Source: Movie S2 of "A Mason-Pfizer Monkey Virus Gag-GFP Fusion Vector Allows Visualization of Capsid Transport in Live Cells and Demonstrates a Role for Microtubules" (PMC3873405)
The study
Mason-Pfizer monkey virus (M-PMV) assembles immature capsids inside the cell, in the pericentriolar region, and they must then reach the plasma membrane to bud. The authors built a proviral vector in which eGFP is fused to the C-terminus of the viral Gag protein, so that individual capsids can be followed in live cells.

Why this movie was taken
It is the two-colour live imaging of Gag-GFP together with tubulin. CMMT cells (rhesus macaque mammary tumour line that constantly makes untagged wild-type M-PMV) were co-transfected with pSARM-GagGFP-M100A and mCherry-tubulin and imaged about 24 hours later at 37°C, 60X. Green: Gag-GFP, labelling virus-like particles. Red: mCherry-tubulin, labelling microtubules. No drug treatment. Single panel, one focal plane. The caption gives one image per second for one minute, but the file has 121 frames, so the real time per frame is uncertain. No clock or scale bar is visible.

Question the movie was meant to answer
How are the Gag-GFP particles positioned relative to the microtubules over time, and how, if at all, do they move?

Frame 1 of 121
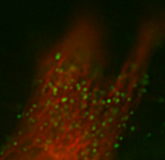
In this rhesus tumour cell, M-PMV Gag is made on cytoplasmic ribosomes and assembles into complete immature capsids before reaching the membrane. Earlier work showed that a signal in Gag's matrix domain engages dynein, bringing Gag to the pericentriolar region for assembly. Finished capsids must then travel outward, an exit previously linked to Env and recycling endosomes, because a particle this large diffuses poorly through crowded cytoplasm. Microtubules could serve as tracks for motor-driven transport, so the movie tests whether capsids run along them, jiggle in place or drift. Gag-GFP probably co-assembles with the cell's untagged Gag, and each punctum could be one capsid or an unresolved cluster.

The cell is already well into particle production: dozens of discrete Gag-GFP puncta are dispersed through the cytoplasm, with no single dominant perinuclear cluster in this field. Microtubules run roughly lengthwise and extend into two tapering processes, with tubulin densest toward the base; no centrosome can be identified. Many puncta lie on or beside filaments, but with microtubules this crowded, overlap alone does not prove attachment. Others sit at the cell margins, and a few lie beyond the tubulin signal, perhaps in thin cytoplasm, a neighbouring cell or already released. Motion cannot yet be judged.

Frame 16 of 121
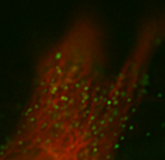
Most capsids seem to be held in place, by tethering to filaments or vesicles or by caging in crowded cytoplasm; no long outward run along a microtubule is visible. Typical puncta wander about their own diameter or less. In the central cytoplasm, one elongated spot resolves into two puncta that separate, close up and separate again, while a pair nearer the broad process pivots around itself. Such reversals fit confined jiggling better than sustained motor transport.

Two exceptions move one way. Near the flank opposite the second process, one punctum creeps inward by a little over a diameter. In the broad process another first stays put, then advances about two diameters, obliquely toward the tip, before fading. Each might be slowly hauled by a motor or carried with a shifting filament, since the microtubules also bend and rearrange, and their opposite directions argue against whole-cell drift. A marginal punctum on the first flank disappears partway through, possibly by leaving the focal plane, so it is not evidence of budding. Microtubules may therefore hold or move capsids passively as well as serve as tracks, but this interval is too short to exclude infrequent runs.

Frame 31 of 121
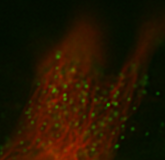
Most capsids still undergo short, individual movements rather than sustained export, and none makes a long run outward along a microtubule. In the central cytoplasm, two puncta turn from lying side by side to nearly end to end along the cell's long axis, then hold that orientation at almost constant spacing. Free diffusion would tend to separate them, so they probably share a vesicle or tether, or sit in the same cytoplasmic pocket.

The largest displacement is sideways. At the base of the second process, one punctum glides almost steadily for nearly three diameters toward the broad process, passing close to a stationary neighbour, then springs back about one. So even a glide suggests active hauling, but the path crosses the main filament direction; a crosswise microtubule, a moving vesicle or drift through a cytoplasmic gap could carry it.

Beside a nearby filament, another punctum moves about one and a half diameters toward the tubulin-dense base in two small shifts, while its neighbour creeps slightly outward. Brief motor engagement, filament bending or confined diffusion could each explain it. A punctum in the far narrow process repeatedly fades and returns, probably crossing the focal plane, which shows why disappearance alone cannot be read as release.

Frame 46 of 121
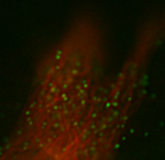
Capsids remain mostly confined, and again none makes a sustained run along a microtubule. The central pair holds its end-to-end alignment at first, then tilts partway through while staying almost touching; turning as a unit strengthens the case for a shared tether, vesicle or pocket. Near the base of the broad process, a blurred spot resolves into two puncta, through slight separation or a change in depth, so it should not be read as a capsid dividing or a new one assembling.

Beside the second process, a punctum shifts roughly one diameter inward and can then no longer be followed. Another, beyond the visible tubulin, moves a similar distance toward the cell, then mostly stays put, dimmer. Displacement there shows that movement need not follow a detectable microtubule, although that particle may already be outside this cell.

Microtubules are also changing: one now hooks across the broad process, and others near the base appear more strongly curved, probably through bending or movement into focus. Such shifts could nudge nearby capsids without motors carrying them.

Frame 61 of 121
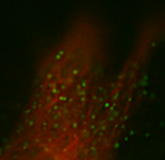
One capsid, or an unresolved cluster, now runs outward along microtubules, the first sustained outward movement seen. Near the cell base, a punctum sits on a bright microtubule bundle beside a second punctum, then leaves it, creeping at first and then covering about a diameter per frame. It follows the bundle, then fainter tubulin that curves tipward, for about five diameters, until it overlaps a stationary punctum in the central cytoplasm. The abandoned neighbour stays on the bundle, so the filaments are not simply carrying everything with them. Motor-driven transport is the likeliest explanation; microtubule plus ends usually point outward, so a kinesin would fit, but polarity and motors are not labelled here.

Most other capsids still move by local, reversible steps. The central pair swings back from end-to-end to side by side, then holds there, almost touching, which fits a shared tether or vesicle. Closer to the broad process, two puncta first spread slightly, then draw together until they overlap. In the far narrow process, a punctum shifts back and forth by about a diameter as its brightness fluctuates, more like a loosely confined particle than motor cargo.

The microtubule hooked across the broad process is no longer distinct, and filaments near the base form a clearer loop, so the network itself bends or shifts in depth.

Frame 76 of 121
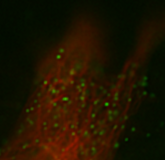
Capsids travel both ways through the basal microtubules. The punctum that ran outward does not stop at the stationary one it met: the two draw into one elongated spot, then separate, and the runner continues outward at the same pace for roughly another three diameters before it can no longer be told from fainter puncta. That makes about eight diameters in all, hard to explain as caged jiggling. Soon afterwards, another punctum close by sharpens into focus and moves about three and a half diameters inward toward the base, then turns and comes back about one. Reversal of that kind could reflect opposing motors or a change of filament.

On the flank of the broad process, one punctum barely moves at first, then slides about two diameters toward the cell base, roughly parallel to the neighbouring filaments, and stops. This go-and-stop pattern fits brief motor engagement, although a sliding filament could also produce it. Filament polarity is not visible, so direction does not identify dynein or kinesin.

In the far narrow process, the loosely confined punctum moves while dimming, then is lost, most likely out of focus. The central pair closes into one elongated spot, while the pair near the broad tip spreads slightly as its outer member shifts tipward. The tubulin loop at the base is no longer distinct.

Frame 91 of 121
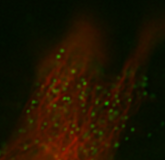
A capsid, or an unresolved cluster, makes another long run, this time inward. On the flank of the broad process, the same punctum that had just slid inward and parked starts again and slides about five diameters toward the cell base, roughly parallel to nearby microtubules. It advances nearly every frame, slows midway, moves fastest near the end at about a diameter per frame, then stops beside a nearly stationary punctum. Its neighbours hardly move, which argues against whole-cell drift, and so long a one-way path, resumed after a pause, is hard to explain as caged jiggling. Motor transport is the likeliest explanation, although a sliding filament could still carry it. In many cells microtubule minus ends lie inward, so dynein would fit, but filament polarity is unknown here. With the earlier outward run, this suggests that capsids can be moved in both directions, so travel along microtubules is not in itself export.

Most other capsids stay confined. The central pair remains merged at first, tilts, then separates into two side-by-side puncta that stay close. That reversal supports a shared tether or pocket over fusion, while the pair near the broad tip barely moves.

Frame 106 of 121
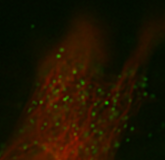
Short hops separated by confinement dominate again, and no capsid makes a sustained outward run. The punctum that slid down the flank of the broad process hardly moves at first, then shifts about a diameter and a half inward, away from the margin, and slows. Its new path cuts across the main filament direction, so it may have switched to an unresolved oblique microtubule or another carrier, or escaped from a cytoplasmic cage.

Higher in the broad process, a punctum leaves its neighbour and hops about two diameters toward the tip within two or three frames, reaching another punctum; shortly afterwards one of them returns nearly as far. The two merge on contact, so which one came back is uncertain, but rapid out-and-back travel fits bidirectional transport as well as a loose tether. Near the base, another hops a little over a diameter to the end of a bright microtubule bundle, backs up slightly and stays there, perhaps captured or obstructed.

The central pair tilts, pivots and ends partly overlapping, still behaving as tethered or co-confined particles.

Well outside the visible tubulin, a faint punctum sharpens while moving about two diameters cellward, then partly reverses. It may be a released particle drifting into focus, or lie in thin cytoplasm or a neighbouring cell; no budding is seen.

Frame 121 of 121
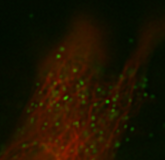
Most capsids end the movie as they began it, confined, but one more makes a quick outward run. In the broad process, a punctum closes on a neighbour, emerges on its far side, hesitates, and then moves about three diameters toward the tip within a few frames, near the edge filaments, before it blurs away, probably out of focus. Its end point is unknown and it is not seen to reach the membrane. Its neighbour stays behind, so motor transport fits better than movement of the whole region.

Near the base, the punctum parked at the end of the bright bundle barely moves at first, then hops about two diameters outward and settles beside a neighbour. Any capture there was therefore temporary, though so fast a step leaves its identity slightly uncertain. The central pair turns once more and closes into a compact, elongated spot, still consistent with a shared tether or pocket.

Beyond the tubulin, the isolated punctum drifts more than two diameters away from the cell and dims, while another sharpens between the two processes. Such freer wandering suggests released particles, but none was seen budding.

Overall, microtubules probably support intermittent, two-way movement of a few capsids; without drug treatment, this movie cannot show whether export needs them.

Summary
M-PMV Gag assembles into complete capsids in the cytoplasm, and earlier work places this assembly near the centrosome. The capsids must then cross crowded cytoplasm to bud. Real time per frame is uncertain, so times are frame numbers. At frame 1 the cell already holds dozens of scattered Gag-GFP puncta, each one capsid or a small cluster, among microtubules running mostly lengthwise.

Most puncta stay confined: of the bright ones that could be followed, over nine in ten ended each 15-frame interval within about a diameter of their start, as expected for caged or tethered particles. A central pair repeatedly turns, merges and separates without parting, probably sharing a vesicle, tether or pocket. A few break out. One runs outward along a basal microtubule bundle for about eight diameters (frames 54–64). Another, on the flank of the broad process, slides inward about two diameters before frame 76, pauses, then five more by frame 88. Another moves about three diameters toward the broad tip (frames 113–118). Microtubules meanwhile bend or change depth, with a basal loop clear around frame 61 and indistinct by frame 76. Particles beyond the tubulin signal wander more freely late on, but no budding is seen.

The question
The movie answers partly. Many Gag-GFP puncta lie on or beside microtubules throughout (frames 1, 31, 61, 91 and 121), but others lie between filaments, at the margins or beyond detectable tubulin. In so dense a network and a single focal plane, overlap does not prove attachment. Most particles move locally and reversibly. A small minority make rapid, directed runs at up to about a diameter per frame, and these go both ways: outward from the base along a bundle and then fainter tubulin (frames 54–64), and inward, roughly parallel to flank filaments (frames 76–88). Neighbours stay put during these runs, so motor transport along microtubules is the best explanation. No particle is followed all the way to the membrane. Without drug treatment, motor labels or known filament polarity, the movie cannot show which motors act or that export needs microtubules.

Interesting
1. At the broad tip, one punctum stays nearly fixed while its partner creeps outward, widening their separation from barely resolved at frame 1 to nearly two diameters at frame 121. This could be slow transport, release from a shared tether, or an anchored capsid beside a mobile one. The separation is clear and the mechanism is not. Tracking in three dimensions with a membrane marker would help.

2. On the outer flank of the second process, a group of puncta shifts together toward the cell base by most of a diameter, while other marginal puncta show little net change. They may be attached to retracting membrane or retrograde actin flow. Confidence is moderate for the movement, low for the cause. Image membrane and F-actin, then inhibit actin or myosin II.

3. The central pair stays together through repeated turns across the movie. Capsids may travel or wait on a shared endosome; in COS-1 cells, a vesicle containing Env was seen carrying at least two capsids, and Env lay mostly in Rab7a and Rab9a endosomes, with little in Rab11a ones [PMC6212865]. Co-confinement is likely here, but the carrier is a guess. Three-colour imaging with Env and Rab7a, Rab9a or Rab11a, followed by correlative electron microscopy, could identify it.

